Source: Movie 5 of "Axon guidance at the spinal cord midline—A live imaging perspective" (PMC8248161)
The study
The authors culture intact spinal cords from chicken embryos (dissected at stage HH22, one day after in ovo electroporation) and film dI1 commissural axons and their growth cones at the floor plate, the intermediate target at the ventral midline.

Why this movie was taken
It illustrates how single growth cones were followed by hand with a virtual tracing tool. No gene is perturbed. dI1 neurons express membrane-bound (farnesylated) tdTomato under the Math1 enhancer, shown in black on a light background. Each frame is a maximum projection of a z-stack from a spinning disk microscope, one every 15 min, covering 7.75 h. The printed clock runs from 2.75 h to 10.50 h. The file has a part labelled "Raw Data" and a part labelled "Virtual Tracing", in which the trace is green with a circle per time point. The black arrowhead marks the growth cone of interest. Black dashed lines: floor plate boundaries; orange dashed line: midline. Rostral is up. Scale bar 20 µm.

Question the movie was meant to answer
What path does a single dI1 growth cone take in the floor plate region, and how does its local growth speed behave over time?

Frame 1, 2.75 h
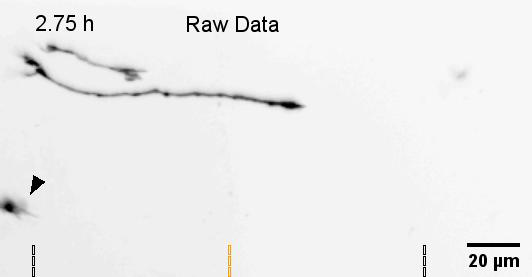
Commissural dI1 neurons in the dorsal spinal cord send axons ventrally to the floor plate, a strip of specialised midline glia that each axon must enter, cross and leave before turning, normally rostrally, along the contralateral border. Other work shows that netrin-1 and Shh help draw these axons in, that contacts such as axonin-1 (contactin-2) with NrCAM permit entry, and that Slit–Robo signalling helps expel them, with Shh and Wnt gradients guiding the turn. The growth cone reads these cues through actin-rich filopodia and advances as microtubules and membrane are delivered behind it. Membrane-bound tdTomato, driven by the Math1 enhancer, outlines sparse dI1 axons but leaves the floor plate cells unseen, so following one tip tests whether it advances steadily or changes pace by region.

The growth cone of interest is just arriving: its compact body still lies outside the ipsilateral boundary, while a thin forward process already reaches that border, probably sampling floor plate cues. The axons are not synchronised. One neighbour has crossed the midline by nearly 30 µm with a slim, tapered tip, whereas another, in the first half of the floor plate, carries a splayed, branched growth cone. Crossing is therefore possible in this culture, but speed cannot yet be judged.

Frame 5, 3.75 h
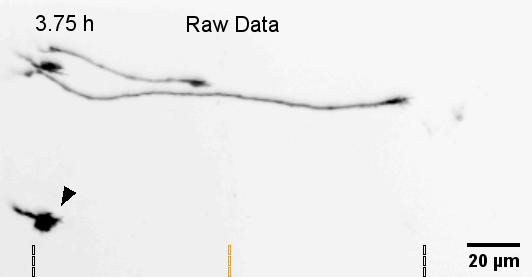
The growth cone of interest has now entered the floor plate, probably because attraction and adhesion to the floor plate glia outweigh repulsion there. Its body moved about 13 µm in the hour, slightly caudally as well, and sits a few micrometres inside the border with its axon shaft trailing behind. Entry was exploratory: at 3.00 and 3.50 h it fanned out many filopodia, alternating with more compact forms at 3.25 and 3.75 h. This fits cycles of actin-driven sampling and retraction. Its body advanced only 1–2 µm in the last 15 min, against 4–5 µm in each earlier step, but one slow step does not establish a pause.

A third neighbour is also entering slowly: emerging at the ipsilateral border beside the post-crossing axon's shaft, it has gained only about 3–4 µm since 3.00 h. The two neighbours already inside moved faster. The one in the first half gained over 20 µm, alternating between splayed and slim tips as it neared the midline. The post-crossing axon gained nearly 40 µm, faster in the second half hour, and almost reaches the contralateral border. Pace therefore differs between axons and perhaps regions; Slit–Robo repulsion might contribute to rapid exit, but this movie does not test it.

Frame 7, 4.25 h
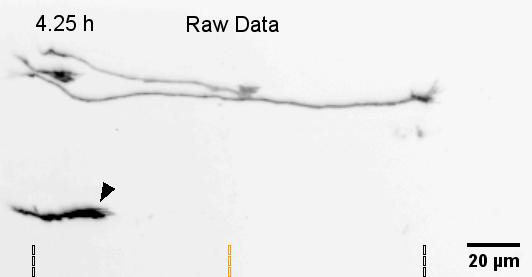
The growth cone of interest has changed from exploring the entry zone to advancing through the floor plate. Its leading edge gained about 7 µm and then 11 µm in the two 15 min steps, so the earlier slow step was brief. Its compact body stretched along the crossing axis, with a broad, thick region behind the tip and fine filopodia pointing mainly forward. Probably protrusion has become polarised, with forward adhesions gripping the glia while microtubules and membrane fill in behind; tdTomato shows only membrane, so this is inferred.

One neighbour has just crossed the midline at about 10 µm per step, and its tip broadened there without obviously stopping. The post-crossing axon slowed to roughly 5 µm per step at the contralateral border, splaying filopodia over it and rostrally. That weakens my suggestion of rapid exit; it fits sampling of exit and turning cues, although no turn has yet occurred.

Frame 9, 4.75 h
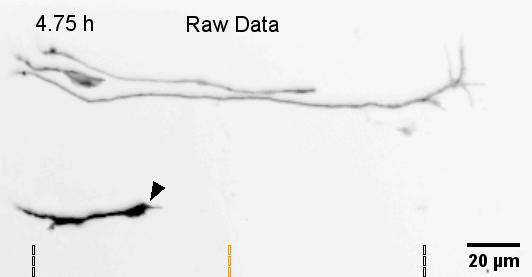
The growth cone of interest keeps crossing, but in surges: its body advanced about 13 µm and then only 3 µm, while a single fine filopodium still reached ahead. It is now roughly 30 µm short of the midline. The thick stretch has separated into a compact tip and a lagging swelling joined by a thinner neck. The neck probably reflects membrane and cytoskeleton consolidating into axon; the swelling could be material left behind or a second growth cone following the same path.

The neighbour that had just crossed gained only about 3–4 µm with a compact tip, then about 18 µm with a slim one. This corrects my earlier impression of uninterrupted midline passage: it slowed briefly just beyond it.

The leading axon has exited by about 12 µm, bending rostrally and extending long filopodia, the longest mostly rostral. This looks like the start of a turn, consistent with reading Shh and Wnt gradients, which the movie cannot test.

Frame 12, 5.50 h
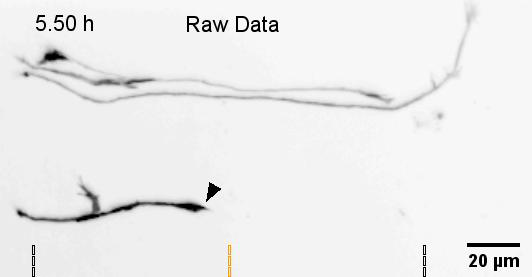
The growth cone of interest now crosses at a more even pace. Its tip gained about 6, 9 and 6 µm in successive steps, staying slim and tapered with few filopodia, and is roughly 9 µm short of the midline. Streamlined shape and steady advance fit polarised, adhesive growth through the first half.

The lagging swelling also moved forward, and after 5.00 h a fainter, filopodia-bearing process spread rostrally from it and then narrowed into a branched stalk. This favours a second growth cone following the first axon over discarded membrane, although a side branch remains possible.

The leading axon has completed its turn: its growth cone splayed with little net gain, then grew rostrally at about 13 µm per step, consistent with choosing among exit-zone cues before committing. The post-crossing neighbour stalled for one step, then gained about 14 and 16 µm, so stop-and-go growth also occurs within the second half. Another growth cone follows its shaft, probably by axon–axon adhesion.

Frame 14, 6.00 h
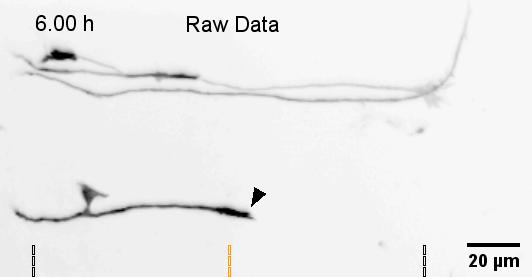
The growth cone of interest has crossed the midline without pausing. Its tip gained about 9 µm in each step, reaching the midline at 5.75 h and lying roughly 9 µm beyond it now. It kept a compact, elongated body with only short forward protrusions, so growth probably stayed polarised. Unlike its neighbour, it shows no slowing just past the midline so far, so that slowing is not a fixed midline response.

The stalk behind it reshaped into a triangular, filopodia-bearing tip but made no forward progress, while the shaft swelling thinned. My second-growth-cone reading is therefore weaker; a side branch remains equally plausible.

The post-crossing neighbour gained about 5 µm, then 13 µm, and splayed at the contralateral border where the leading axon had done so, again consistent with sampling exit cues. The leading axon has grown rostrally out of view, its bend smoothing, perhaps under tension. The follower advanced about 8 µm per step, whereas another growth cone just inside the ipsilateral border barely progressed.

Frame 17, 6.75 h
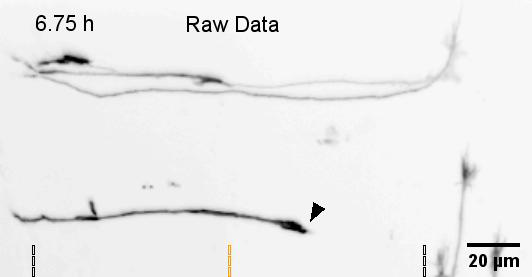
The growth cone of interest keeps a moderate pace through the second half of the floor plate, gaining about 7, 6 and 9 µm per step to lie roughly 30 µm beyond the midline while veering slightly caudally. Its body broadened with short lateral protrusions, then slimmed as it sped up, probably local sampling without loss of forward polarity. The stalk behind it shrank to a stub, which favours a transient, retracting side branch over my earlier second-growth-cone reading.

The post-crossing neighbour barely advanced across the border while extending filopodia both rostrally and caudally. It then turned rostrally along the leading axon, so adhesion to that axon may reinforce the guidance cues. Its follower slowed and bulged just short of the midline.

Another growth cone entered from the caudal side beyond the contralateral border, growing rostrally by about 14 and then 23 µm. Longitudinal growth can thus outpace crossing, perhaps because its direction is already settled.

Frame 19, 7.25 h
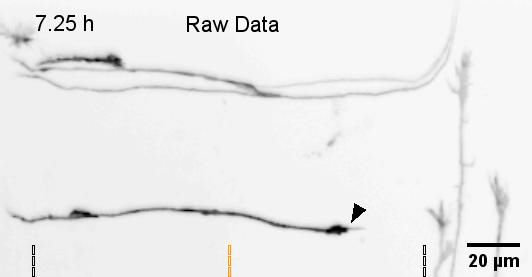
The growth cone of interest is in sustained, polarised growth toward the exit. Its body gained about 8 and then 7 µm, putting it roughly 44 µm past the midline and 29 µm short of the contralateral border. Its caudal veer has straightened. The compact body now sends one fine filopodium about 6 µm ahead, probably sampling the path, though exit-zone cues need not reach it yet. The stub far behind flattened into a small shaft thickening, supporting a resorbed side branch.

The follower crawled about 4 µm, then crossed the midline with a 17 µm surge, so slowing can precede crossing too. It also shifted from one pioneer shaft onto the other, suggesting adhesion that is not tied to one partner, though projection overlap could mimic contact. The growth cone inside the ipsilateral border resumed at about 6 µm per step.

Beyond the contralateral border, the longitudinal growth cone kept roughly 19 µm per step, leaving lateral filopodia along its shaft; two others also extended rostrally, but more slowly, so fast longitudinal growth is not universal.

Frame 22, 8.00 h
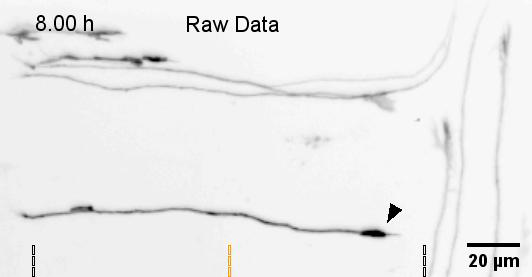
The growth cone of interest approaches the exit by surging and pausing, so its smooth second-half pace has not lasted. Its front gained about 10 µm, then essentially nothing as its body lengthened backward, then about 5 µm as the body became compact again behind a renewed fine filopodium. Probably membrane and cytoskeleton caught up before protrusion resumed. Its front is now about 15 µm from the contralateral border, still without splaying.

The follower raced roughly 25 µm along the pioneer shaft in one step, then slowed and fanned caudally off it about 11 µm before the border. Axon contact may speed crossing, but apparently does not prevent independent sampling near the exit.

Beyond the border, one longitudinal growth cone spread broadly over a neighbouring shaft, then slimmed and gained about 18 µm; another ran at 16–22 µm per step. Their slowness noted earlier was therefore temporary. Another axon entered the floor plate rostrally at about 11 µm per step, so entry need not be slow.

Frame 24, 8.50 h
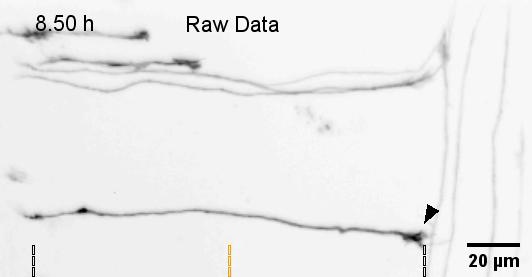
The growth cone of interest has reached the contralateral border and switched from advancing to exploring. Its body gained about 12 µm in one step while still compact, then only about 1 µm as it splayed into several short protrusions. A faint, fine process, probably a filopodium, extends about 10 µm past the border toward the longitudinal axons. This is the third axon to slow and spread here, after a compact second-half crossing, which supports sampling of exit and turning cues. It has not chosen a direction yet.

The follower lost its caudal fan, slimmed back onto the pioneer shafts and advanced about 13 µm, bending rostrally across the border. Its independent sampling was therefore brief; adhesion to the pioneers, shared cues or both could explain the correction.

The nearest longitudinal growth cone gained about 23 µm, then roughly 11 µm as it met the turned pioneers, perhaps slowed by that contact. On the ipsilateral side, two growth cones advanced only 4–8 µm per step.

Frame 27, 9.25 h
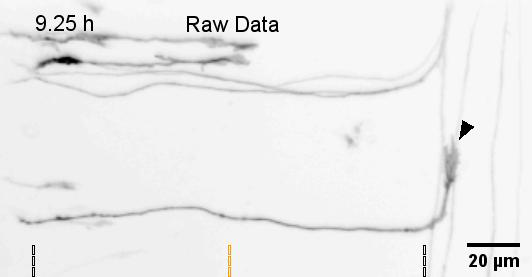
The growth cone of interest has committed to a rostral turn, after only a short exploration. By 8.75 h it had crossed the contralateral border by about 12 µm and spread broadly over the longitudinal axons, with a heavier rostral edge and finer processes reaching laterally and caudally. By 9.00 h it pointed rostrally. Its leading edge gained about 15 µm in that step and 17 µm in the next, faster than most of its crossing. Probably rostral protrusions were stabilised while the others retracted, with microtubules following. It stayed broad, with several forward filopodia, between two longitudinal axons, and its new shaft already cuts obliquely across the corner between the points where it crosses them. Contact may therefore support this growth and hold the bend, although Shh and Wnt gradients could set its direction.

The follower's bend has smoothed alongside the pioneers, consistent with a completed rostral turn. A faint growth cone has appeared along the caudal side of the shaft of interest, well before the midline, gaining about 8 µm in the last step. It is probably a new follower, though regrowth of the side branch is possible. On the ipsilateral side, one growth cone sped up to 12–15 µm per step; its neighbour crawled, then surged about 12 µm. Both have crossed the midline, so their earlier slowness was temporary.

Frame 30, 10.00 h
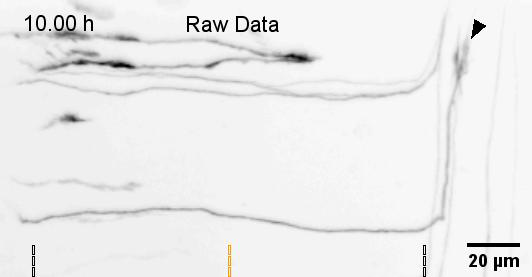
The growth cone of interest is now in sustained rostral growth, so its turn has held. Its leading edge gained about 13, 15 and then 9–12 µm per step, faster overall than its crossing, which fits growth along a direction already chosen. It still samples: it splayed sideways and left fine processes along its new shaft, became more compact, then split into two forward prongs. Most shaft processes have since disappeared, probably resorbed as the axon consolidated. Its tip drifted slightly away from the floor plate along a neighbouring longitudinal axon, so adhesion may help steer it. The oblique cut across its exit corner has kept its place since 9.25 h, with kinks where the shaft crosses two longitudinal axons. Adhesion at those crossings probably anchors it, whereas the pioneers' bends are rounder.

The faint growth cone along its shaft has advanced little by 9.75 h. The two rostral growth cones that had crossed the midline spread toward each other, met, and now share one compact tip about 34 µm past it, suggesting mutual adhesion, though projection could mimic contact. On the ipsilateral side, another growth cone entered and advanced about 6–10 µm per step, as did an earlier entrant caudal to it.

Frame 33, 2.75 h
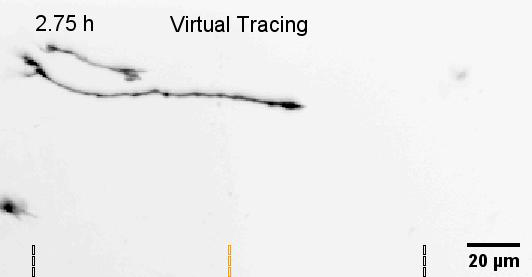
The growth cone of interest finishes the recording still growing rostrally: its leading edge gained about 11 µm by 10.25 h with a slender body, then left the field by 10.50 h. Its shaft stays free of side processes, so axon consolidation probably followed closely behind, while the exit corner keeps its oblique cut. Along its shaft, the faint growth cone has extended to about 21 µm short of the midline by 10.25 h, so this axon probably has a follower of its own.

The two neighbours sharing a tip advanced about 8–10 µm per step. One spread side protrusions near their junction at 10.25 h, which shrank to a kink by 10.50 h as the front splayed short of the border. Adhesion therefore seems to persist without stopping sampling. A later entrant elongated into a slim rod, gaining only 3–5 µm per step.

The clock now returns to 2.75 h because the same recording is replayed for tracing; the axons have not retracted. The traced growth cone is again just outside the floor plate. In the first pass it took about 5 h to cross roughly 150 µm, averaging near 30 µm/h, against about 50 µm/h after turning. The tracing can test this difference.

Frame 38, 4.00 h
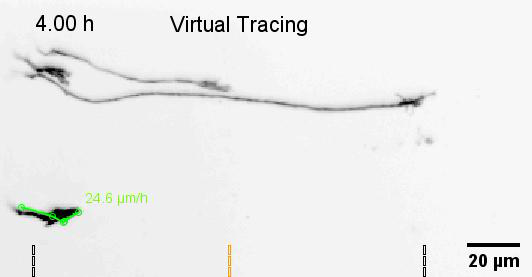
The tracing shows the growth cone of interest slowing just inside the floor plate, then resuming growth in a new direction. The local speed falls from 49.2 to 18.5 and then 2.5 µm/h, before recovering to 24.6 µm/h. At its slowest the tip gained less than 1 µm in 15 min, so the slow step noted in the first pass was a near standstill, though a brief one. The path ran slightly caudally before this stall and angled rostrally after it, so steering came with the change of pace. Filopodia spread at 3.50 h, the body was compact during the stall, and it stretched forward by 4.00 h. Probably actin-based sampling ended with adhesions being stabilised on one side, allowing traction and microtubule advance to resume.

The 49.2 µm/h peak probably overstates entry speed, because the first point lies on the splayed body and the next at its front; the leading edge itself gained perhaps 6–7 µm.

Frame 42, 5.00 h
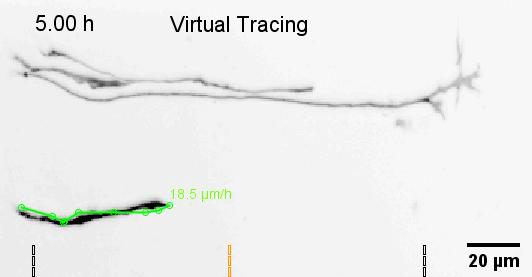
The growth cone of interest surges through the first half of the floor plate, then brakes without stalling. Its traced speed doubles to 52.3 µm/h, holds at 49.2, then drops to 18.5 µm/h for two steps, ending about 22 µm short of the midline. The surge runs almost straight across with an elongated body. The slowing brings a compact tip, a slimmer neck and a slight rostral tilt, so probably protrusion eased while microtubules and membrane consolidated new axon. As this happens well before the midline, it is unlikely to be a midline response.

The peak matches the average I estimated after turning, so the floor plate does not impose a low speed limit; longitudinal growth may simply sustain fast steps for longer.

The shaft now takes a smoother line than its tip did, cutting the bend after the stall point. This could reflect axon tension, although slight drift or hand placement of points could contribute.

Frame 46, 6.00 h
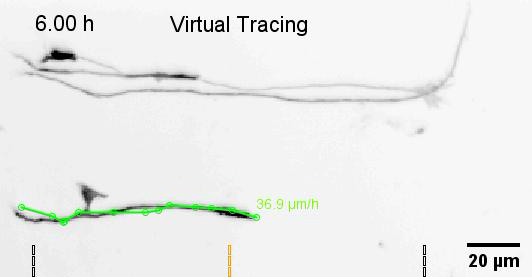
The growth cone of interest crosses the midline at its typical pace, with neither a stall nor a surge. Its traced speed rises to 36.9 µm/h, dips to 24.6 before the midline, reads 30.8 on arrival at 5.75 h and returns to 36.9 as the tip moves about 10 µm beyond. The mean, about 32 µm/h, is close to the roughly 30 µm/h I estimated for its whole crossing. The midline therefore imposes no visible brake on this axon.

Its path drifts slightly caudally from 5.00 h and bends more in the last step, so the veer I placed in the second half began before the midline. Small asymmetries in adhesion or protrusion could cause this.

The presumed side branch arises near where the tip was at 4.00–4.25 h and reshapes without advancing, while the tip keeps moving. It apparently does not drain enough material to slow the leading growth cone.

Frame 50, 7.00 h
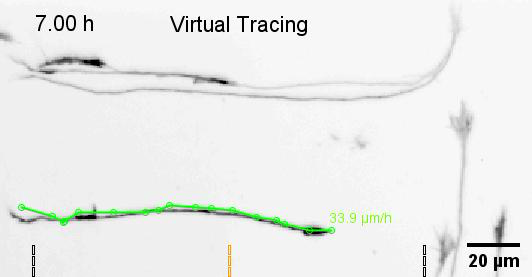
The growth cone of interest keeps crossing the second half of the floor plate, slowing less than its trace suggests. Its traced speed falls from 27.7 to 12.3 µm/h, then recovers to 36.9 and 33.9, leaving its tip about 38 µm past the midline. The 12.3 µm/h step starts from a point on a fine process about 4 µm ahead of the body; the body itself advanced about 7, 6, 9 and 8 µm per step. Only a mild slowing therefore remains, roughly 20 µm beyond the midline, with a broadened, blunt body that lengthens as speed returns. Probably the forward process was withdrawn or overtaken while the growth cone reorganised its adhesions. The caudal veer continues to 6.75 h and straightens in the last step, so here steering does not coincide with the slower step.

The side branch shrinks from club to stub while a thickening appears in the shaft at its base, favouring resorption. Recycled membrane could help fuel the tip, but this movie cannot show that.

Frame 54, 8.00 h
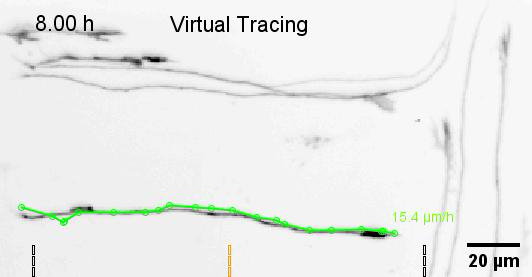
The growth cone of interest advances steadily, then almost stops before the exit. Its traced speed reads 43.1, 27.7 and 3.1 µm/h, then recovers only to 15.4, leaving the tip about 11 µm short of the contralateral border. The 43.1 peak largely records a new fine filopodium about 6 µm ahead, because the body gained about 8 µm in that step and 10 µm in the next. The stop is real by either measure, with no clear gain by body or tip. It comes about 16 µm before the border, as the body stretches backward without splaying; by 8.00 h it is compact again. Probably protrusion stalled while membrane and cytoskeleton caught up, although early exit cues could contribute. The 15 µm I gave earlier was to the body, whereas the trace includes the fine forward process.

The only comparable standstill, 2.5 µm/h, came about 12 µm inside the entry border. Both edges may slow this axon more than the midline, but one axon cannot establish that. Here the path stays nearly straight, so a stall need not bring steering.

The branch's upright stub vanishes by 7.25 h, but a thickening persists at its base, so it is either incompletely resorbed or folded against the shaft.

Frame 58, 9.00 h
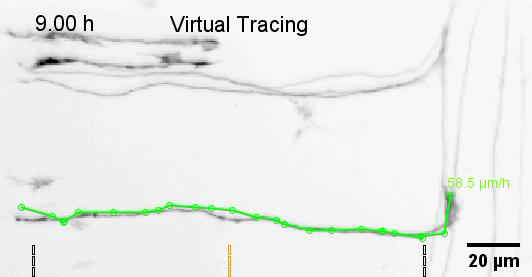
The growth cone of interest stops at the contralateral border, crosses it, and only then turns. Its traced speed is 43.1 µm/h up to the border, 3.1 as it splays there, 36.9 as it crosses by about 8 µm with little change of direction, and 58.5 as it swings almost at a right angle rostrally. This third near standstill strengthens the idea that the floor plate edges, more than the midline, slow this axon. Probably filopodia sampled exit cues during the stop, then rostral adhesions were stabilised on the longitudinal axons. The 58.5 µm/h is the fastest step so far but may be inflated, because the point moves from a splayed body to its front. My earlier 12 µm past the border measured the spread outline rather than the tracked point.

The branch-base thickening has largely gone, supporting resorption. Near the midline the shaft now bows about 3 µm caudal to the traced path, so tension alone does not explain its shape; slack or movement of the surrounding tissue may contribute.

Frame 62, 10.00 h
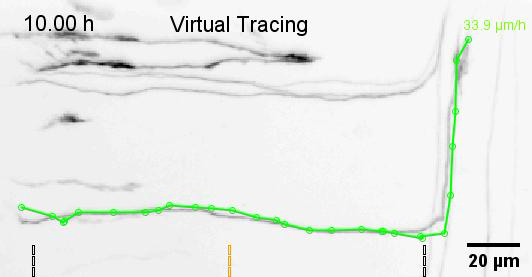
The growth cone of interest now grows rostrally about twice as fast as it crossed. Its traced speed reads 70.8, 52.3, 77 and 33.9 µm/h, a mean of about 58 µm/h against roughly 28 from the first traced point to the border. Two of these steps exceed the crossing peak of 52.3, so longitudinal growth does more than sustain crossing speeds.

It still varies its pace, but never stalls. The slower steps come as it splays with side processes at 9.50 h and as a forward prong angles laterally at 10.00 h; the 77 µm/h step comes with a slimmer body. Probably sampling costs speed, while a settled direction and adhesive longitudinal axons spare it full stops. Individual values are approximate, since the tracked point lies on fine processes up to 10 µm ahead of the body.

The corner of the shaft lies about 5 µm rostral to the traced turn and inside it, close to where it had settled by 9.25 h. Its kinks fall where it crosses two longitudinal axons, so tension may have pulled it inward until adhesion held it. In cultured olfactory axons, tension and axon–axon adhesion compete in this way (PMC5478281).

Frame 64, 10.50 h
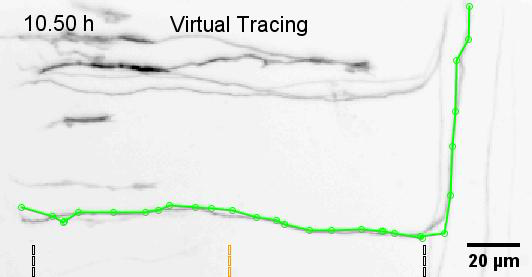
The growth cone of interest keeps growing rostrally on the contralateral side until it leaves the field. Its last traced step reads 49.2 µm/h by 10.25 h and runs straight rostrally, and no point is added at 10.50 h because the tip is gone from view, not stopped. The body has followed the lateral prong of 10.00 h, so that detour became the path, probably because adhesions there were stabilised. The five steps after the turn average about 57 µm/h, against roughly 28 for the crossing.

The exit corner keeps the oblique cut it has had since 9.25 h, inside the traced turn and kinked at the longitudinal axons. It is therefore held rather than steadily straightened, probably by a balance of tension and adhesion.

On this axon, the three near standstills fell near the floor plate edges and none at the midline. This suggests that entry and exit decisions cost time. The two growth cones trailing the neighbouring shafts also advance, and a faint one has extended along this axon's own shaft. Later axons therefore seem to use earlier ones as tracks, although projection could mimic contact.

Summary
Commissural dI1 axons cross the floor plate by cycles of filopodial sampling, polarised advance and consolidation of new shaft. Other work shows that contactin-2–NrCAM contact permits entry, Slit–Robo signalling helps expel axons, and Shh and Wnt gradients guide the rostral turn (PMC10617602); this movie tests none of these. The growth cone of interest lay just outside the floor plate at 2.75 h, entered by 3.75 h and nearly stopped there. It then surged, reached the midline at 5.75 h without stalling, and paused before the exit at 7.75 h. At 8.50 h it splayed at the contralateral border, crossed by 8.75 h and turned rostrally by 9.00 h. It then grew along other longitudinal axons and left view after 10.25 h. Neighbours followed the same sequence at different times, and later growth cones used earlier shafts. The pioneers' bends rounded after turning; this axon's corner was cut obliquely by 9.25 h and then held, probably by tension balanced against adhesion. A presumed side branch formed and shrank away.

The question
The growth cone took a nearly straight path across, deviating caudally at entry and gently again around and beyond the midline, then turned rostrally at almost a right angle just past the contralateral border (trace at 10.50 h). Its speed was discontinuous. The traced steps to the border average about 28 µm/h, against about 57 after the turn. It nearly stopped at 3.75, 7.75 and 8.50 h (2.5–3.1 µm/h), and its body stalled at those times too. It moved at 30.8 µm/h on reaching the midline and 36.9 at 6.00 h. Other swings, such as 12.3 at 6.50 h and 43.1 at 7.25 h, partly reflect points placed on fine filopodia. The movie answers clearly for this axon, within hand-placement and 15 min sampling limits, but only partly for dI1 axons generally.

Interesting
First, the standstills lay near the floor plate edges, and speed doubled after turning. Entry and exit decisions may cost time, while a settled direction allows fast growth. Two neighbours also lingered just inside the entry border, and two slowed at the exit. In similar cultures, Cables1 knockdown lengthened the wait at the exit without changing crossing time (PMC10617602), so the two steps are separable. I am confident for this axon, but not generally, because one neighbour slowed just past the midline, another just short of it, and a third entered quickly. Tracing many axons, with and without Robo or NrCAM knockdown, would test it.

Second, follower growth cones tracked pioneer shafts, swapped partners and sometimes shared a tip; a faint one even extended along the traced axon. Axon–axon adhesion may speed crossing and correct steering. I am moderately sure, because projection could mimic contact. Two-colour 3D imaging would test contact, and laser ablation of pioneers would test dependence.

Third, a filopodia-bearing process spread from the shaft after 5.00 h, near where the tip had been at about 4.00–4.25 h, and later shrank away. It may be a branch that is suppressed while the leading tip advances, or the lagging part of a split growth cone; splits in the floor plate are normally transient and leave no collateral (PMC7775108). The shrinkage is clear, but its identity is uncertain. Faster imaging with microtubule and actin reporters, and ablation of the leading tip, could show whether it would otherwise grow.

